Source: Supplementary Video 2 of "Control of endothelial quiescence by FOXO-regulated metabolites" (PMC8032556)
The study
The authors study how metabolites and the transcription factor FOXO1 act on endothelial cells, in cultured human umbilical vein endothelial cells (HUVECs) and in mice. One metabolite they test is S-2-hydroxyglutarate (S-2HG).

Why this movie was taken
It follows the cell cycle in live HUVECs given cell-permeable S-2HG (800 µM in most of the study's experiments; vehicle is DMSO). Supplementary Video 1 is the matching control. Cells carry the lentiviral FUCCI reporter: red nuclei (mCherry-hCdt1) are in G0/G1, green nuclei (mVenus-hGeminin) are in S/G2/M, and yellow nuclei express both. Single panel, IncuCyte live-cell imaging. The printed clock runs from day 0, 0:00 to day 4, 0:00. In the matching experiment, treatment lasted 48 h and was then withdrawn for a further 48 h; the movie's length fits this, but no label marks the switch. The frame interval is not stated and the frames shown have no scale bar.

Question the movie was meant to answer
How, if at all, do the numbers and proportions of red and green nuclei change over time with S-2HG and after its withdrawal?

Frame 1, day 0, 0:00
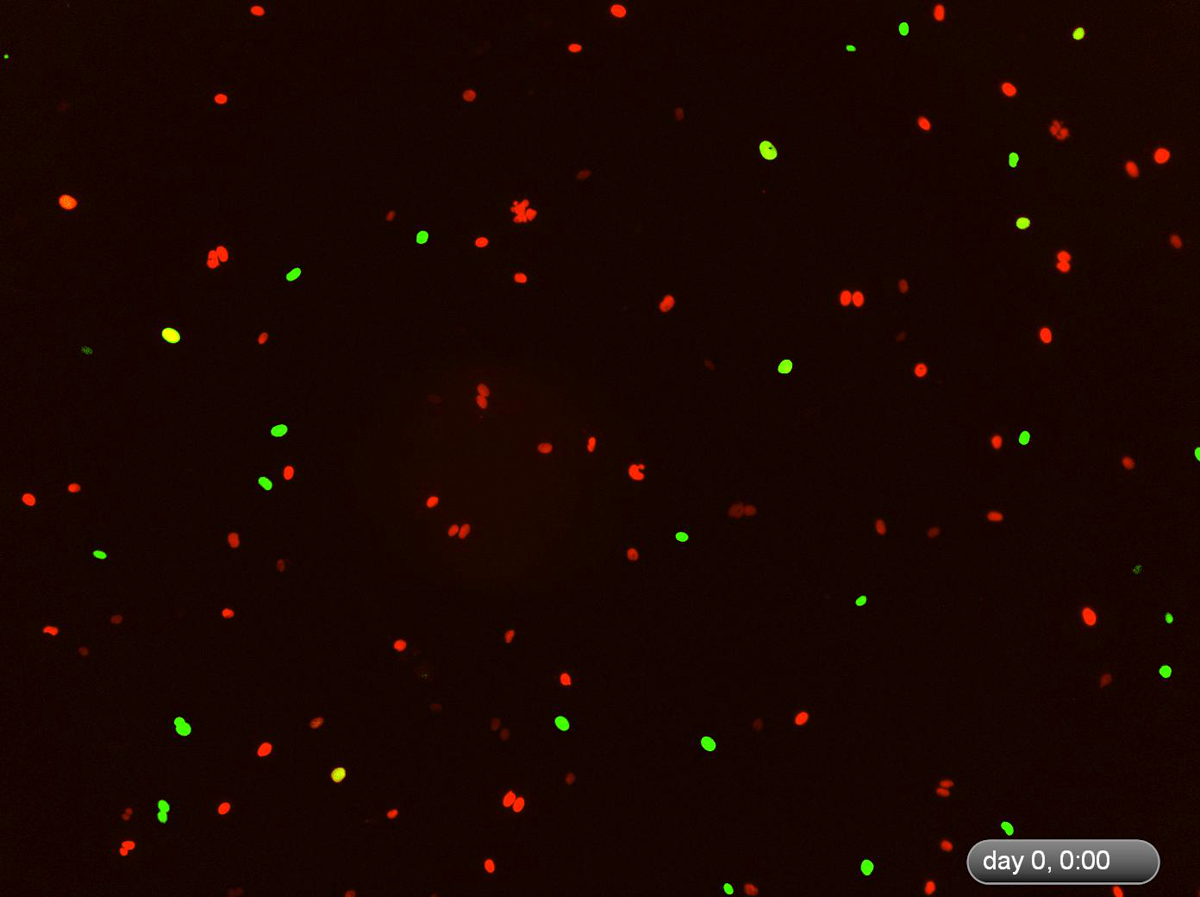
These HUVECs are a sparse endothelial culture whose cell-cycle position is read from their nuclei. The mCherry-hCdt1 fragment accumulates in G0/G1 and is destroyed as S phase begins; mVenus-hGeminin accumulates through S/G2/M and is cleared by APC/C from late mitosis into G1. Nuclei carrying both are mostly crossing G1/S. The reporter cannot separate a cell resting in G0 from one passing through G1; only time can, by showing whether it enters S phase.

Endothelial cells switch between proliferation and reversible quiescence, which FOXO1 is known to promote. S-2HG can inhibit 2-oxoglutarate-dependent dioxygenases, so the experiment asks whether it alters cycling and whether any change reverses on withdrawal.

At time zero the population is asynchronous and cycling: most visible nuclei hold hCdt1, roughly a quarter to a third hold hGeminin, and a handful hold both. Close pairs of hCdt1 nuclei are probably recent sisters, and faint hCdt1 nuclei could be early G1 cells or weak expressers. A few lobed or clustered hCdt1 nuclei suggest abnormal or multinucleate cells. The wide spacing suggests that crowding is not yet restraining division, although unlabelled cells would be invisible. This mix probably reflects the state before S-2HG could act.

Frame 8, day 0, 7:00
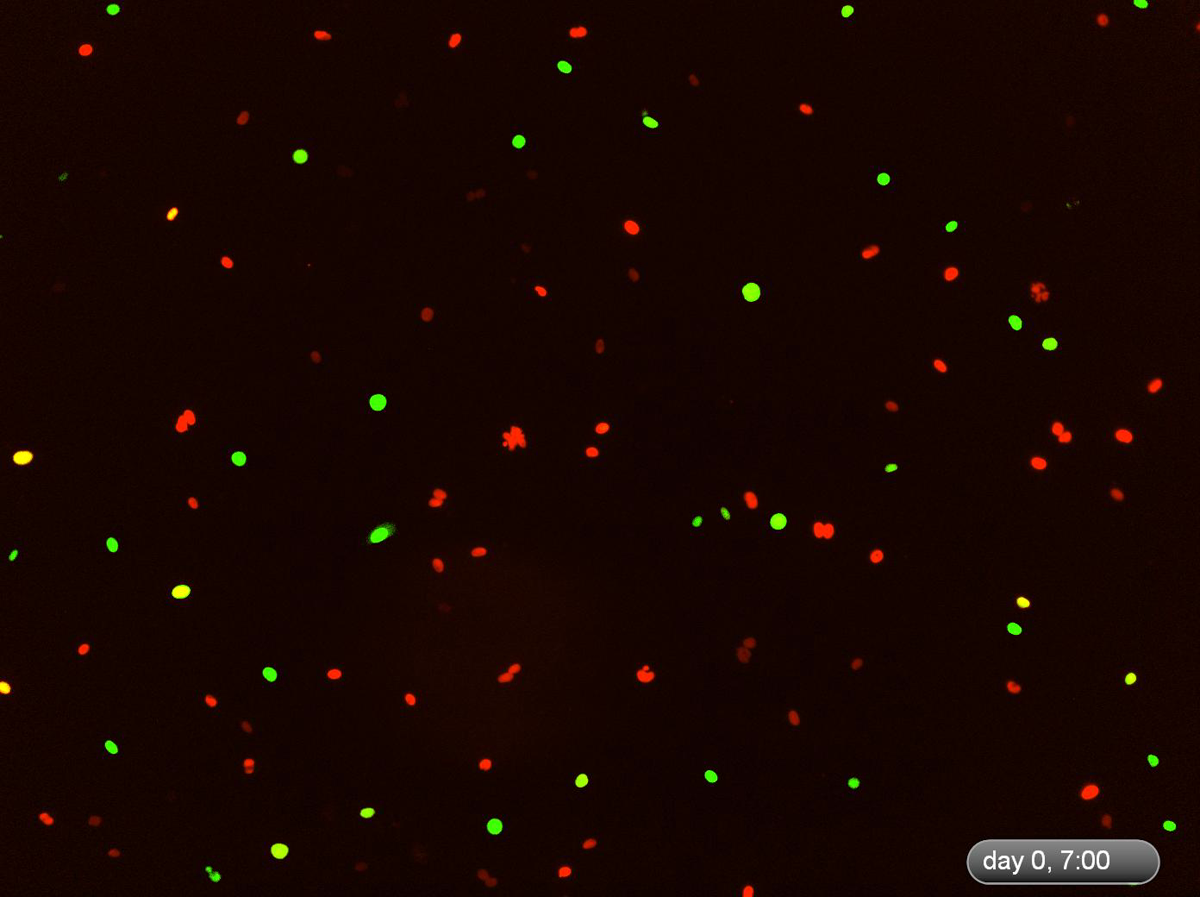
Cells are still crossing from G1 into S phase, so early exposure has not visibly imposed a G1 block. Several nuclei followed over these seven hours begin with hCdt1 alone, gain hGeminin to become double-positive, and two or more then lose most hCdt1; in the original FUCCI design SCF-Skp2 drives that loss (PMC7705701). Their commitment may predate any S-2HG action, since cells past the restriction point normally complete S phase.

Many starting hGeminin nuclei keep it. Smooth, round hGeminin bodies rise from one to about ten by 6:00; some may be S/G2 nuclei enlarging, but rounding also fits cells entering mitosis, and I cannot identify a clear division. One cell has hGeminin spread beyond its nucleus from 5:00, perhaps because it is approaching mitosis, has a leaky envelope or expresses the reporter strongly.

The lobed hCdt1 nuclei have not entered S. Some close hCdt1 pairs migrate as tight units, so they may be binucleate cells rather than the recent sisters I suggested. hGeminin nuclei seem somewhat more common, but the field shifts in the last hour, making followed cells safer evidence than counts.

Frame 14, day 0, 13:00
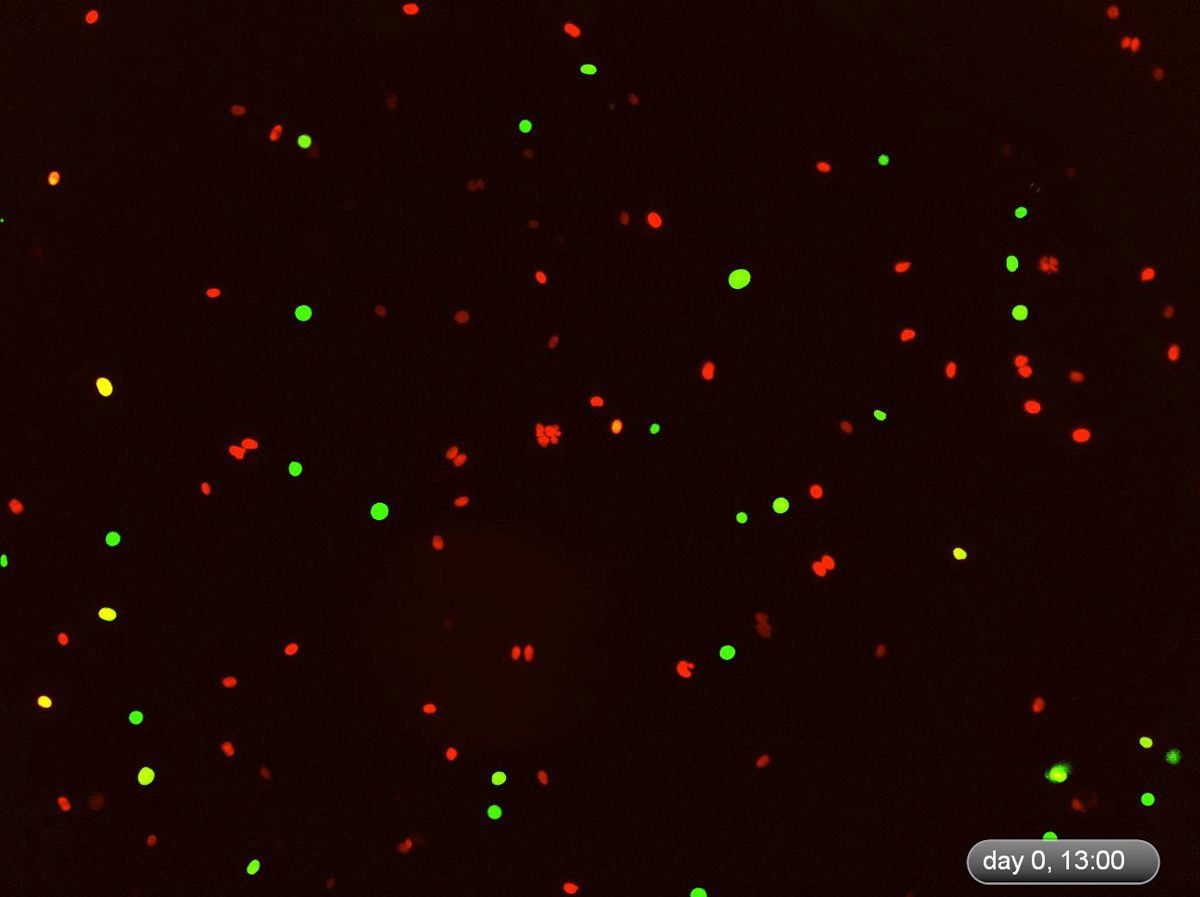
The S/G2/M population is holding rather than expanding: entry into S is now rare among followed cells, with only one clear hCdt1 nucleus gaining hGeminin and becoming double-positive. At least seven other double-positive nuclei stay so for all six hours, which could mean stalling near G1/S or slow hCdt1 destruction. In the matching control nearly all double-positive nuclei have resolved by this time, so S-2HG probably contributes.

Most hGeminin nuclei persist. A few disappear: two bright ones go within an hour or two, while another dims over about four hours. Abrupt loss fits mitotic exit, because early G1 daughters are dark until hCdt1 builds up, but detachment or death would look similar; slow fading is harder to explain by mitosis. At the last time point another hGeminin nucleus turns diffuse, perhaps at envelope breakdown.

The cell whose hGeminin had spread becomes one large, smooth sphere at 9:00 and stays so without dividing. In the control, a cell that spreads hGeminin the same way rounds and splits in two within about two hours, so this one is probably held in mitosis. Lobed and paired hCdt1 nuclei remain out of S, and the pairs keep migrating together, supporting binucleation.

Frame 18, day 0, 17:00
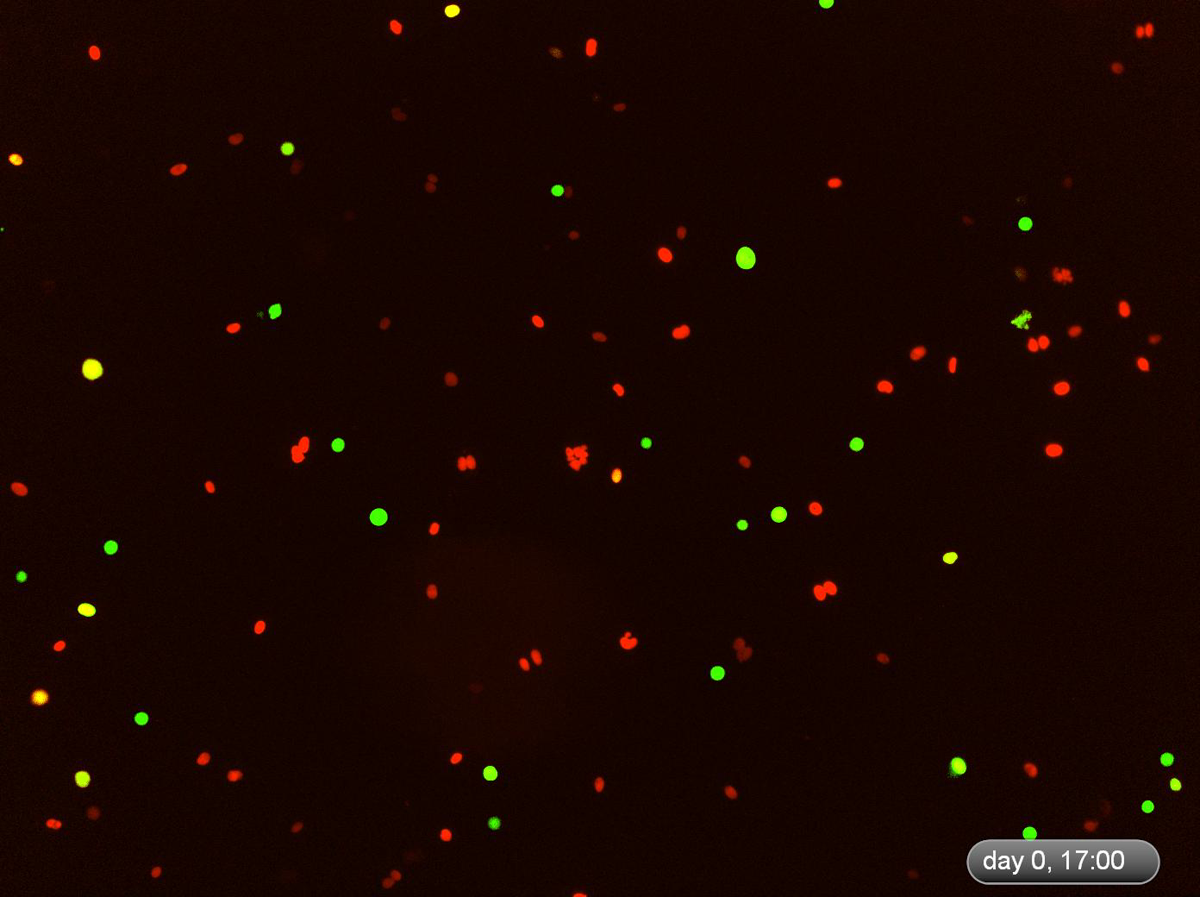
The S/G2/M cells are failing to complete division: well over half of the hGeminin bodies are now smooth and round, against one or so at any time in the matching control, and none visibly yields two daughters. Probably many have entered mitosis and been held there. The nucleus that looked diffuse at 13:00 has become such a round body and remains undivided for three hours, and the large sphere formed at 9:00 is unchanged.

Two hGeminin nuclei, one near the upper edge and one beside the lobed hCdt1 nucleus, lose almost all signal within the last hour, each apparently leaving one dim nucleus with some hCdt1. This speed suggests APC/C-driven destruction; a single remnant raises the possibility of exit without division, though dark daughters could be missed.

Elsewhere, a hGeminin body becomes ragged over about two hours, then partly recompacts beside a small fragment; another breaks into a jagged shape at the end. Death after prolonged mitosis would fit both, but aborted mitosis or envelope rupture could look similar.

Most double-positive nuclei persist, now about ten hours for some, and I see no clear new S entry.

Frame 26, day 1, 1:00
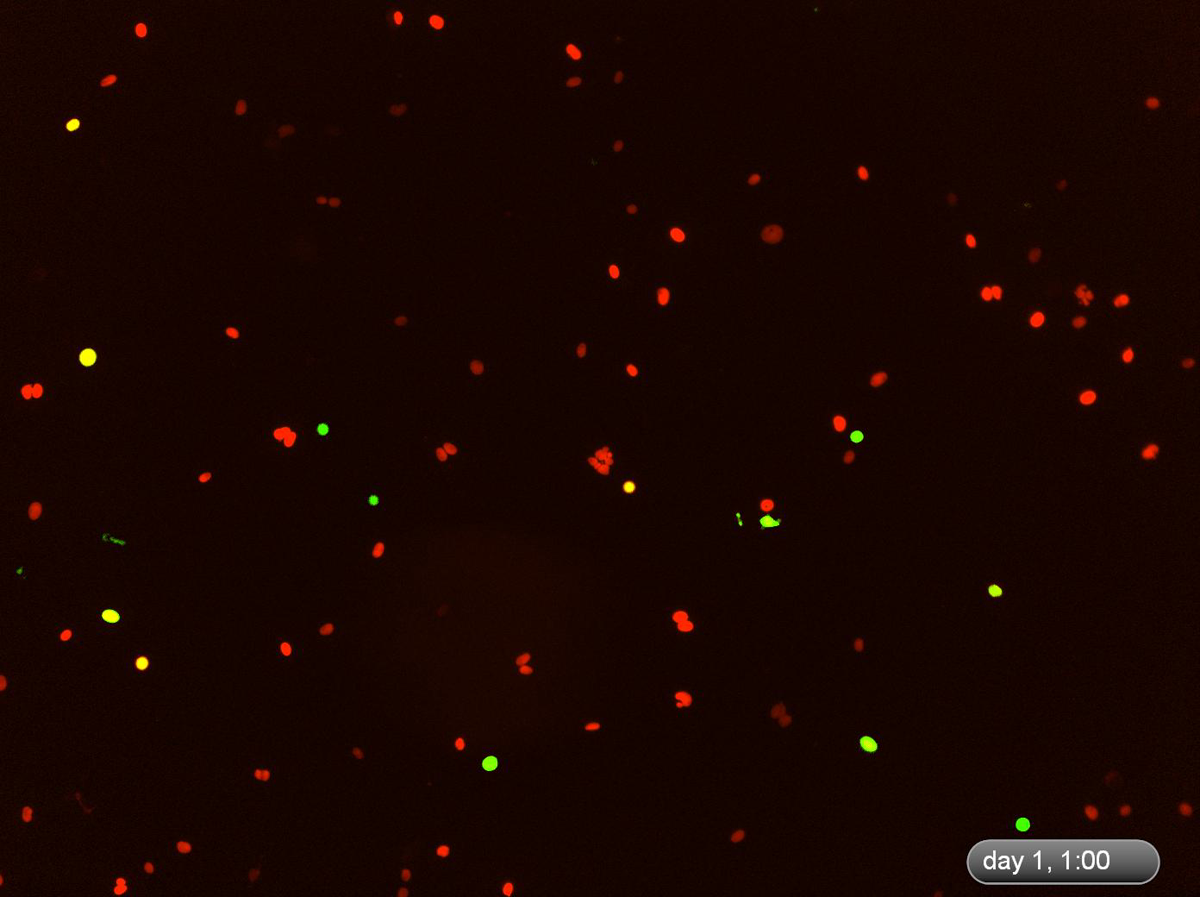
The S/G2/M population is collapsing, mostly through apparent cell death rather than division: hGeminin nuclei with little hCdt1 fall from about two dozen to eight. Many follow the same course: a smooth, round hGeminin body breaks into scattered fragments, sometimes pulls back into a smaller compact body, then fades or vanishes. This suggests apoptotic blebbing and fragmentation. The large sphere that formed at 9:00 fragments at 20:00 after eleven hours, and the one that became diffuse at 13:00 fragments near 23:00, so death after prolonged mitotic arrest is the likeliest reading. The two cells that were ragged at 17:00 have both gone.

A minority exit alive without dividing. The largest hGeminin nucleus loses its signal between 18:00 and 20:00 and becomes one large, dim hCdt1 nucleus that persists, consistent with a tetraploid G1-like cell after skipped or failed mitosis; in other cells, G2 damage can collapse G2 directly into such a state through p21 and APC/C (PMC12316910).

The hCdt1-only population stays roughly level, without the surge seen in the matching control, where cells divide over the same day and then start a new S phase. With almost no new S entry here, the survivors shift toward G0/G1.

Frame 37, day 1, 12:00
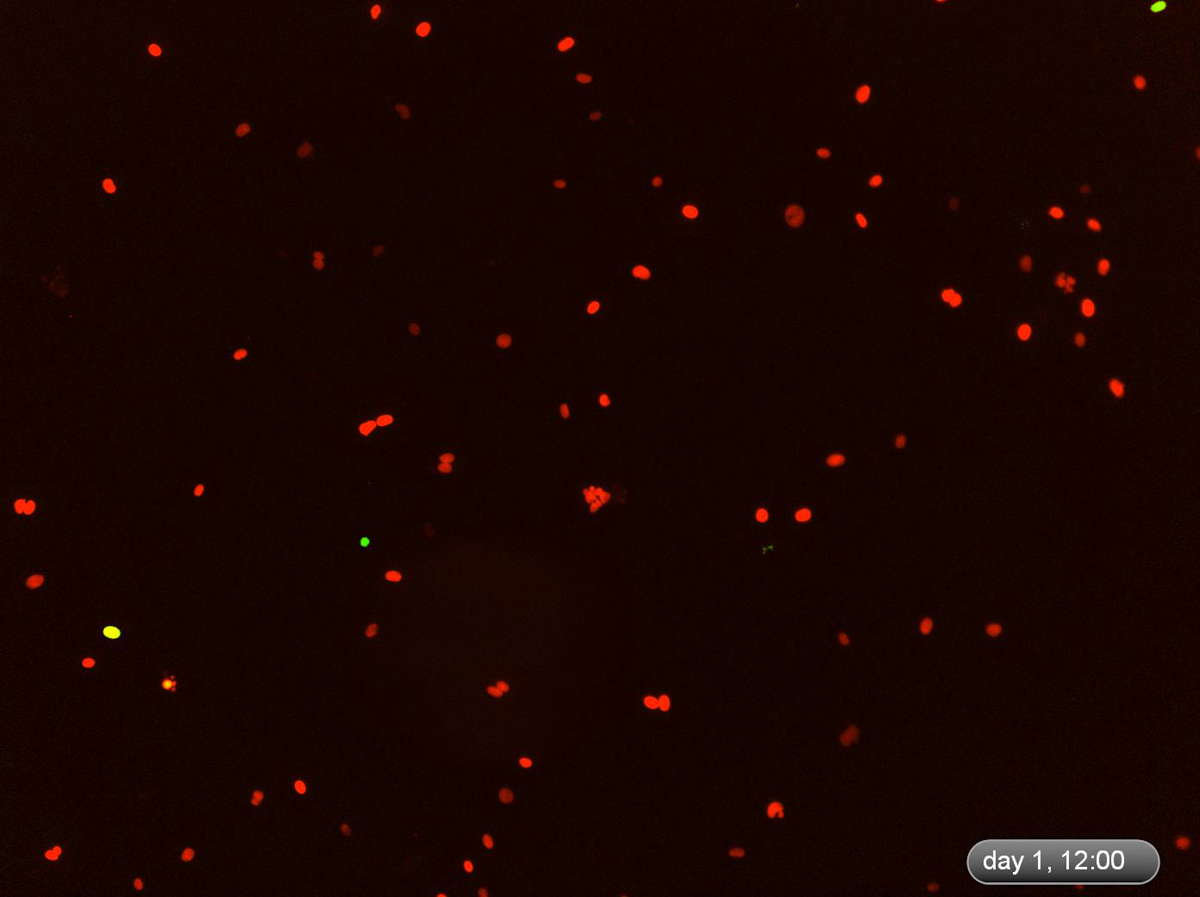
The culture is settling into a G0/G1-like state by emptying its S/G2/M compartment, now as much through undivided exit as through apparent death. About thirteen hGeminin-positive cells or remnants fall to four, one of which migrated in from outside. I see no new S entry.

At least three hGeminin nuclei each become a single hCdt1 nucleus that persists. The switch takes no more than about two hours, consistent with APC/C-driven hGeminin destruction without cytokinesis; these cells are probably tetraploid. A smooth double-positive nucleus likewise loses hGeminin gradually after 6:00 but keeps hCdt1, so it may have left late G1 or G2.

Two rounded double-positive cells become dim, speckled hCdt1 clusters. If they survive, this supports failed mitosis as a source of lobed nuclei, and it weakens my G1/S-stall reading for these cells. Other hGeminin bodies fragment or vanish, probably by death.

The hCdt1 population remains roughly level. Whether it is reversibly quiescent is still untested.

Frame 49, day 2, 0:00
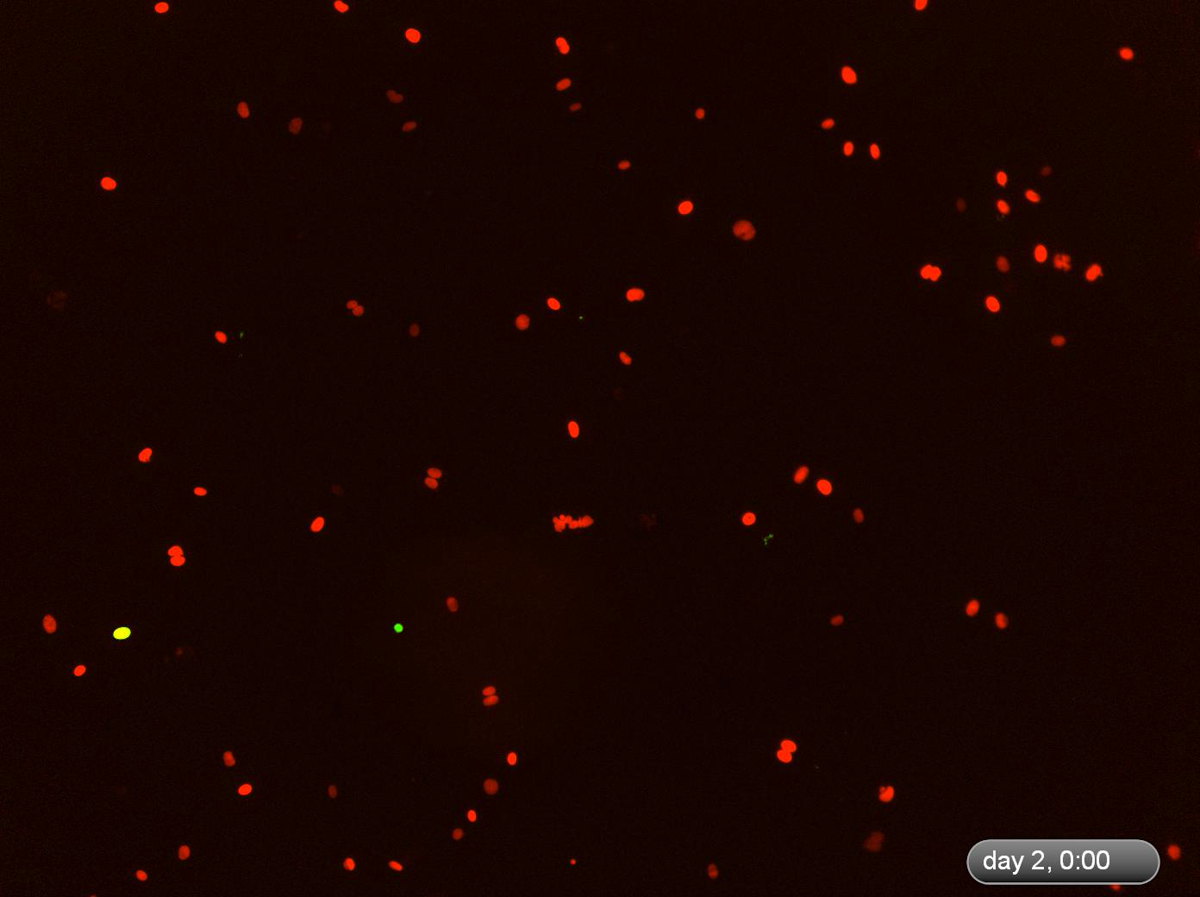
The culture has reached a stable non-cycling state: for twelve hours no hCdt1-only nucleus clearly gains hGeminin, and I see no division. One shows only a faint hGeminin rise around 16:00 that fades within hours. The hCdt1 population stays roughly level, and its nuclei keep migrating, so most cells are arrested but alive. Whether they are in G0 or a prolonged G1 remains open.

Only two conspicuous hGeminin signals remain. One smooth double-positive nucleus persists throughout; it has held both reporters since the start, too long for a normal G1/S crossing, and is probably stalled. The other is a small round body, perhaps a dying cell. A third drifts off the field's edge, and a speckled double-positive cell loses hGeminin by about 16:00, leaving a faint remnant.

The multilobed hCdt1 cluster stretches out but survives, and several tight pairs travel intact, supporting binucleation. One close pair separates within two hours, so those were two cells. If withdrawal comes at 48 h, reversibility is tested from here.

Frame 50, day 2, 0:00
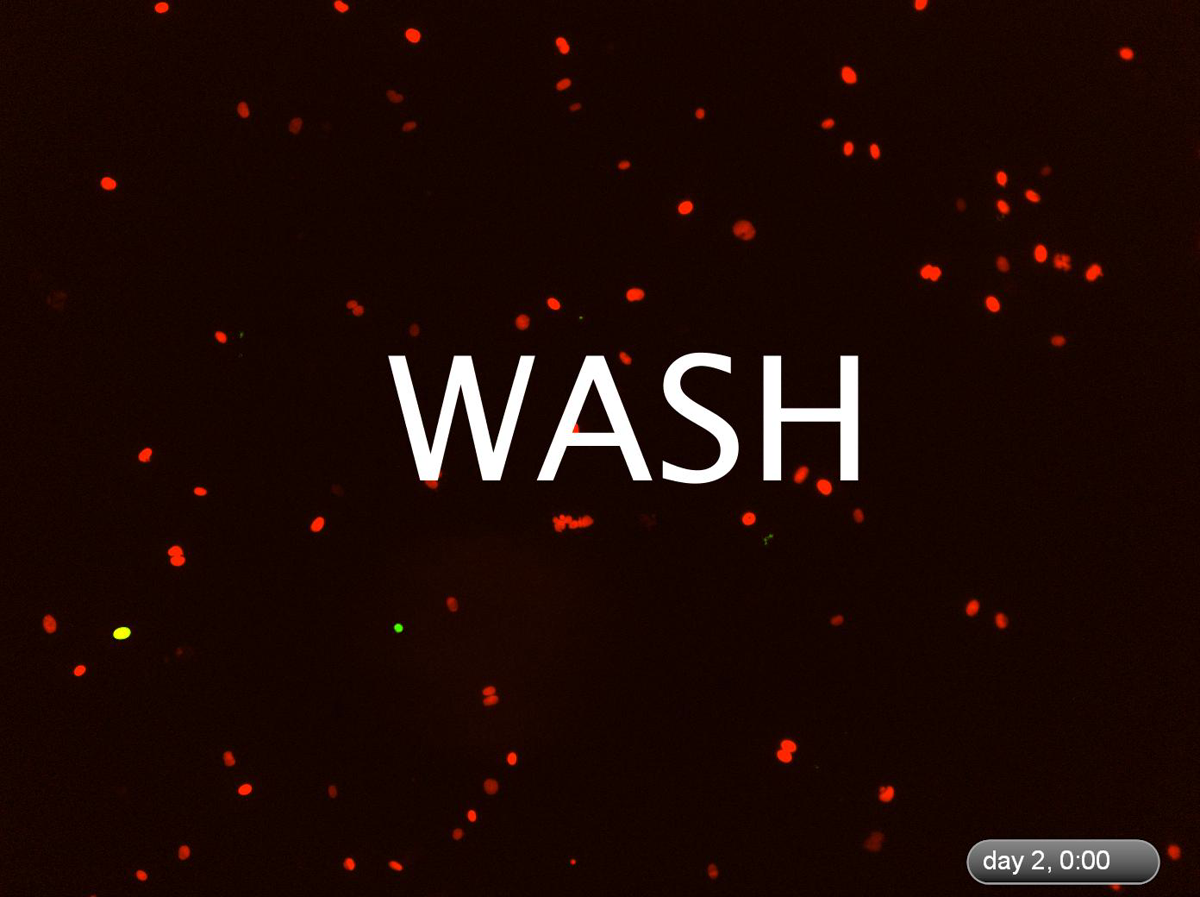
The cells have not changed: this is the same moment as before, now marked "WASH", which confirms that S-2HG is withdrawn at 48 h. The starting point for recovery is therefore a population almost entirely in a G0/G1-like state, with roughly 70 to 80 hCdt1-only nuclei, one double-positive nucleus, one small round hGeminin body and a few hGeminin-bearing fragments.

Recovery need not be immediate. Ester-delivered S-2HG can linger inside cells until it is exported or oxidised by L2HGDH, and in other work quiescent cells commonly need many hours after restimulation to reach S phase. If the arrest is reversible, hCdt1-only nuclei should gain hGeminin, then lose hCdt1, and eventually divide into two. Continued hCdt1 alone would favour lasting arrest. The lobed and paired nuclei may respond differently, since tetraploid cells often stay arrested through p53. Fresh medium could itself stimulate cycling, so the washed control matters.

